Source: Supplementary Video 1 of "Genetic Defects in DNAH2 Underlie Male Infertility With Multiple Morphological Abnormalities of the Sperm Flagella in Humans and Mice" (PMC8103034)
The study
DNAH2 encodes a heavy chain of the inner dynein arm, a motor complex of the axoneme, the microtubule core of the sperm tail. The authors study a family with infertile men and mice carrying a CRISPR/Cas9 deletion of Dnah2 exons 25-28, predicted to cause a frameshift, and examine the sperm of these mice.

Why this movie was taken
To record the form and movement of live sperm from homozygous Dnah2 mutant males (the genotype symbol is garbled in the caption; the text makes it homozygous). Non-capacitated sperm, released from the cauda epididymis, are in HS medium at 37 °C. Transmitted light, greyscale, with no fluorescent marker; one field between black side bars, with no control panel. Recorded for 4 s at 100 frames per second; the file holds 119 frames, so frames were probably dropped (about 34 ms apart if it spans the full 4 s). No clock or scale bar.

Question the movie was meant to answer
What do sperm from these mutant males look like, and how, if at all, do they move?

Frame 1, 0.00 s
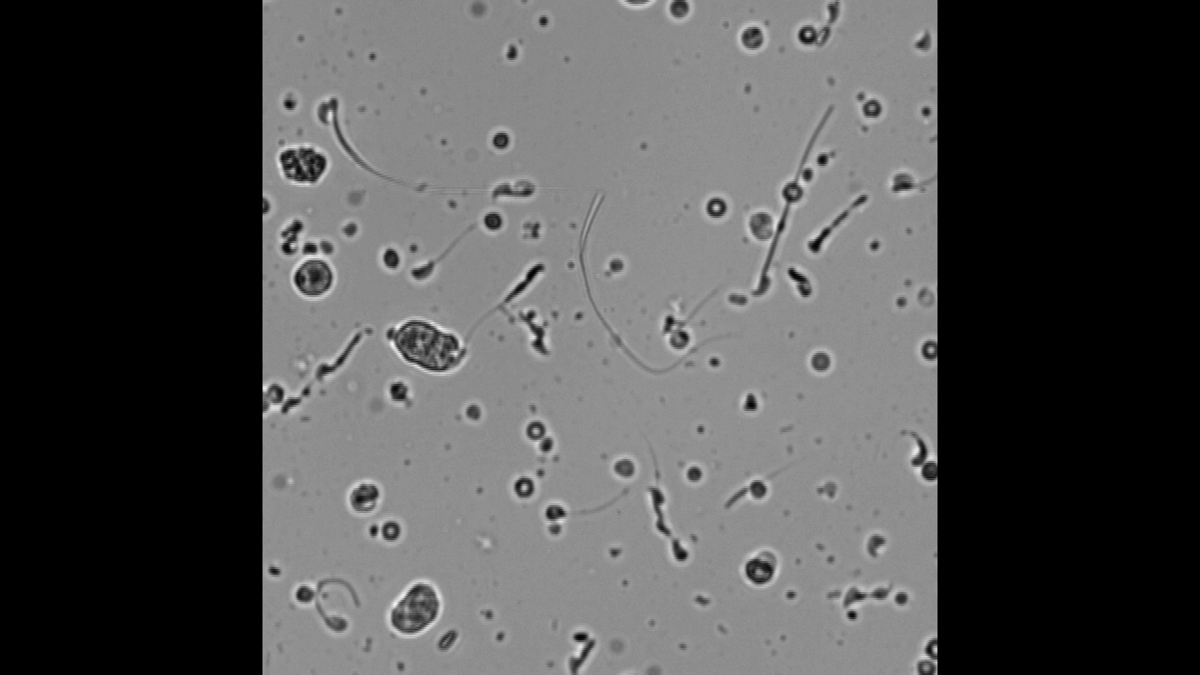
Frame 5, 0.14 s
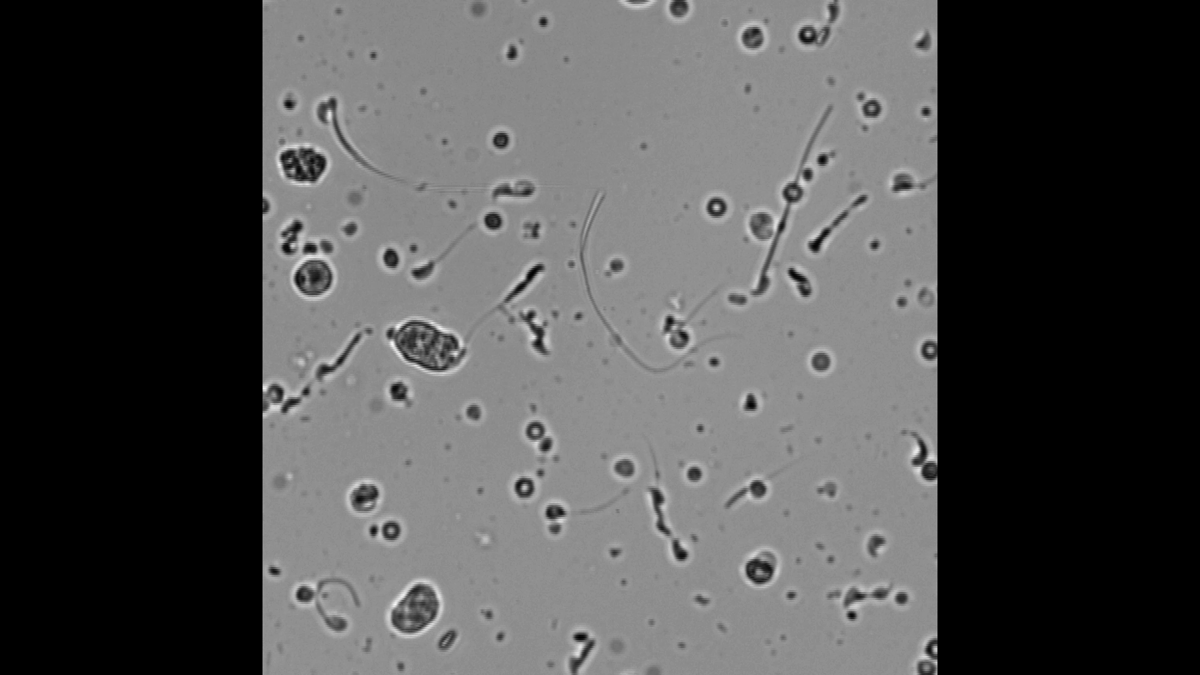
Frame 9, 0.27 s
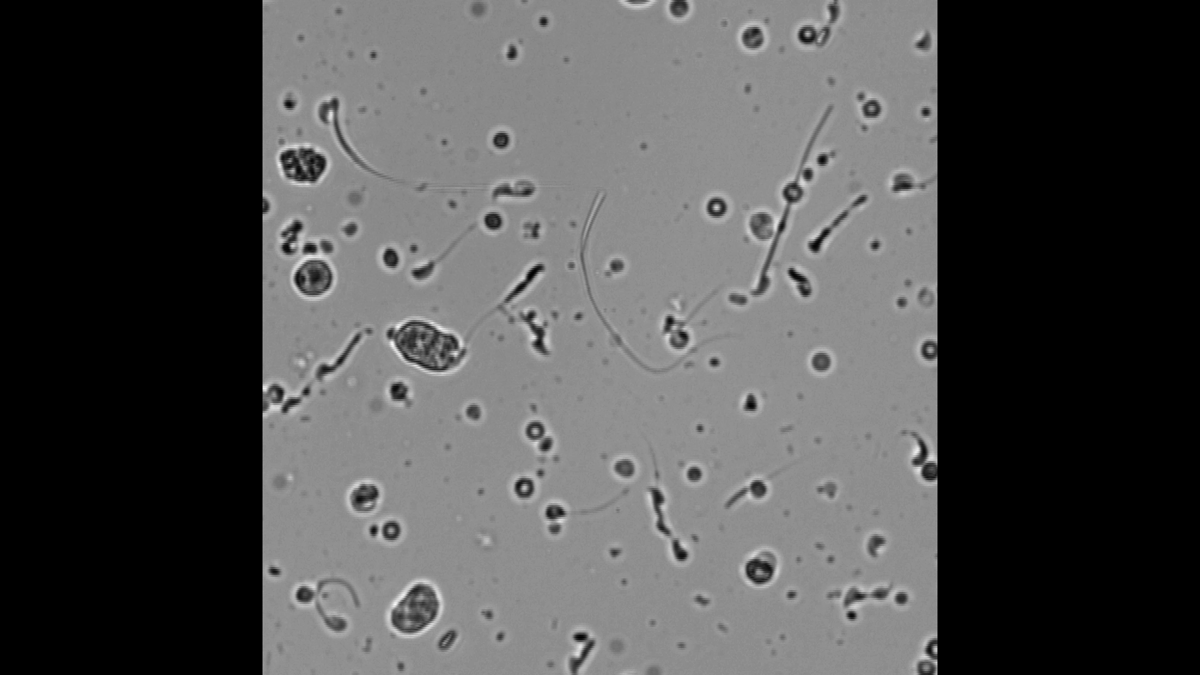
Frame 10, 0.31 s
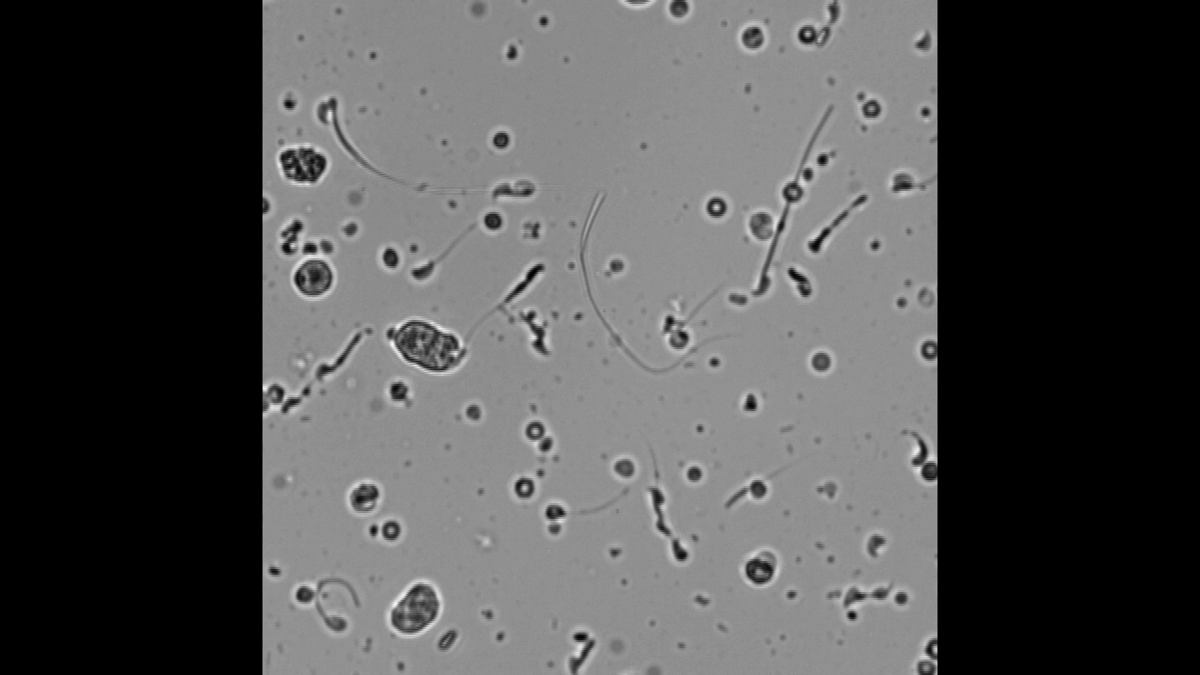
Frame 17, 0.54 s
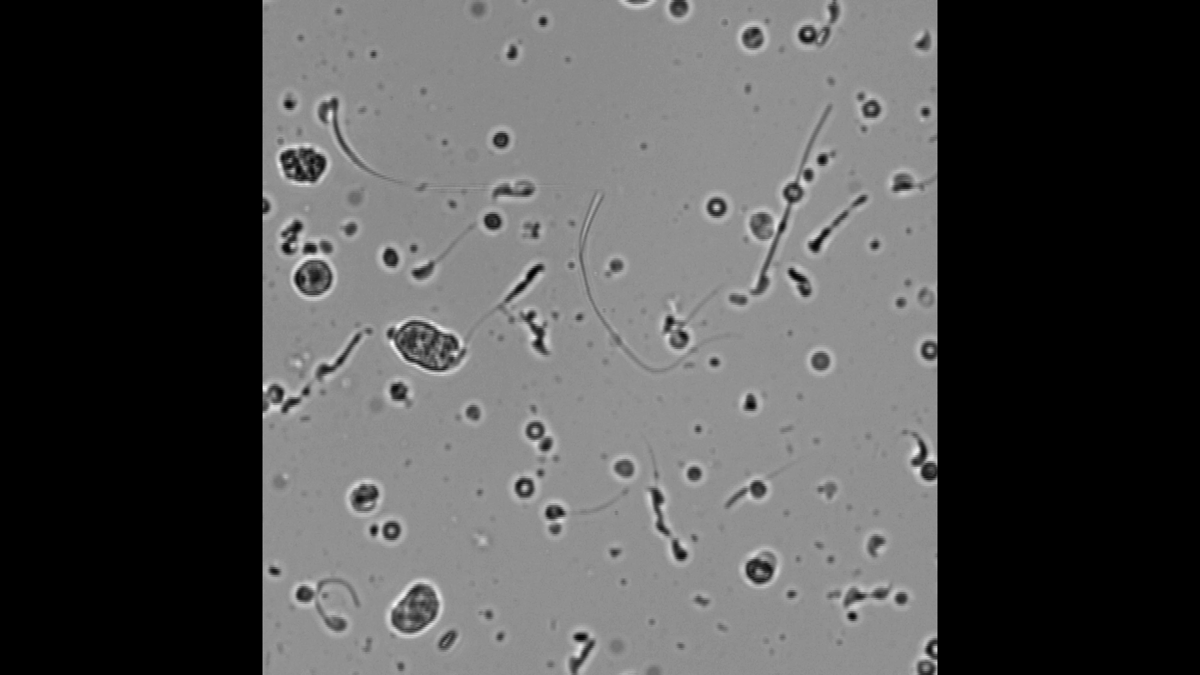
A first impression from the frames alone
One mutant tail flexes fast as a standing bend that stops at the kink. Seen: the stout part bows and flattens again and again, its head end rocking against its middle. The kink keeps its place, the principal piece beyond it hardly bends, and no bend travels. Known: a propulsive beat needs dynein-driven sliding plus a phase lag along the axoneme. Inference: a few dyneins may still slide doublets in the midpiece while propagation fails, so mutant axonemes without a beat would not all be without motor output. The boundary may be the midpiece/principal-piece junction, where stiffness changes, or a point held on the glass. Heat or vibration of a loosely held tail is not excluded.

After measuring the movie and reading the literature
Mutant sperm tail flexes fast but never swims
In a single movie, 1 of 14 sperm or tail pieces measured from Dnah2 mutant mice flexes fast with a passing rhythm, and the flexing does not stop at the kink as first thought but continues, weaker and delayed, into the thin part of the tail; what drives it is untested.

The tests that would decide the cause cannot be run here: there is no dead, fixed, ATP-depleted, dynein-inhibited or wild-type sperm to compare, no second movie, and only about every third frame of the recording. What follows concerns one cell.

Sperm lacking DNAH2 are described by the authors as immotile, with a few near-normal tails that 'only vibrated and twitched'. The first reader proposed that one such tail flexes as a standing bend stopping at a kink, driven by leftover motors.

The flexing is real. Between head and kink the tail bows by about one pixel rms mid-way and much less at the kink. One spatial pattern carries 88.5% of it, almost in phase along the stout part, and the head rocks with it. Stuck cells move only 0.01-0.03 pixel. Of 14 sperm or tail pieces measured, 2 flex fast; only this one has a peak at 0.42 cycle per frame.

That rhythm is unsteady. Over the whole movie it beats a noise model at p=0.0045, and it stands out in frames 41-80, but it is not significant in frames 1-60 or 60-119 taken alone. Brownian particles reveal the thinned 100 fps cadence, leaving 12.6 or 17.4 Hz.

The claim that it stops at the kink fails. The thin principal piece beyond is out of focus, which hid its movement, but its image fluctuates in step with the stout part, with a phase sliding from +32 to -73 degrees between x430 and x556; empty strips show no such order. The slide is clear in the second half and weak in the first. It could be a passive tail dragged along or a feeble real wave, and aliasing hides its direction.

Cause is inferred, not seen. Heat should bow a normally stiff tail by only nanometres on my estimate (stiffness; scale guessed from sperm size), and neighbours do not share the rhythm, which favours motors; DNAH9 and some arm densities remain in these mutants. Against this, the mutant tail is misbuilt and may be softer, and the other flexing sperm moves widely without any rhythm. The kink may be the midpiece end or a glass contact.

The nearest known result is the source paper, which already reports vibration. What is left as new is modest: in one cell, an unsteady rhythm and its delayed spread past the kink. No figure or supplement page viewed plots motion. Original frames and inhibited controls are needed.

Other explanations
1) Heat, in a misbuilt and very soft tail: about 0.15. Against: my nm-size estimate and the narrow whole-movie peak. For: B is large and noise-like (p=0.74); rhythm absent in several windows; stiffness unmeasured.
2) Vibration or local flow moving a loosely held tail: about 0.15. Against: granular cells 0.01-0.03 px; beads and droplets lack the peak. For: the stuck sperm head at x514 has a trace in the band (0.19 of power, but 0.007 px rms); a shared sway near 2 Hz exists.
3) Codec or dropped-frame artefact: <0.05; displacements reach 2 px in one object and cadence was checked.
4) A weak travelling beat rather than a standing bow: about 0.35, overlaps the best explanation. Phase slides past the kink; it reads as base-to-tip at 12.6 Hz, tip-to-base at 17.4 Hz.
5) Kink is a glass contact rather than the midpiece end: about 0.4; it drifts about 0.5 px slowly but hardly moves fast. Position about 20 um from the head (inferred scale) fits the midpiece end, but the annulus is misplaced in many mutant sperm.

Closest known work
Nearest: PMC8103034 (opened): same movie, 'vibrated and twitched'. Left as new: the unsteady rhythm in 1 cell and its lagging spread past the kink.
PMC4749303 (passages opened): self-sustained oscillatory doublet sliding in demembranated bull sperm; same idea of oscillation at doublet level, but reactivated normal sperm.
PMC8159377 (passages opened): tethered WT and Crisp2 KO mouse sperm, about 7 Hz; full beats.
PMC11540302 (passages opened): Dnah3 KO sperm nearly all immobile by CASA; no trace of flexing in passages read.
PMC8635859 (passages opened): Dnah1 mutant mice infertile; no tail tracing in passages read.
PMC9977434 (passages opened): Cfap57 mutant sperm immotile by CASA.
PMC10061002 (passages opened): Ciona; inhibitor blocks the reverse bend after the initial bend.
PMC10453820, PMC7136151, PMC10917850 (passages opened): altered waveforms in sperm that still beat.

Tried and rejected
Sperm B as a repeat: flexes in one mode with fixed nodes (92% of variance) but no rhythm (p=0.74). Tail C: slow 2.3 Hz sway, partly shared with beads and droplets (correlation to -0.54), treated as drift or flow; its high score in a check lies at the 0.1 cut-off of the test and is spill-over from that sway. The 11 other sperm or tail pieces: 0.02-0.11 px rms, no peak at 0.42; several reach low permutation p through slow correlated motion, and two stay just below 0.05 against AR(1) (head514 p=0.034, sp910 p=0.026) at 0.017-0.023 px, so this test has false positives at about that level. Edge tracking of the principal piece gave inconsistent signs from defocus fringes, so only phase and coherence are used. Frame timing could not decide 12.6 from 17.4 Hz. Stout-part phase change is too small, and too near possible camera row delay, to prove travel there. Searches found no traced residual movement of Dnah2 mutant sperm.

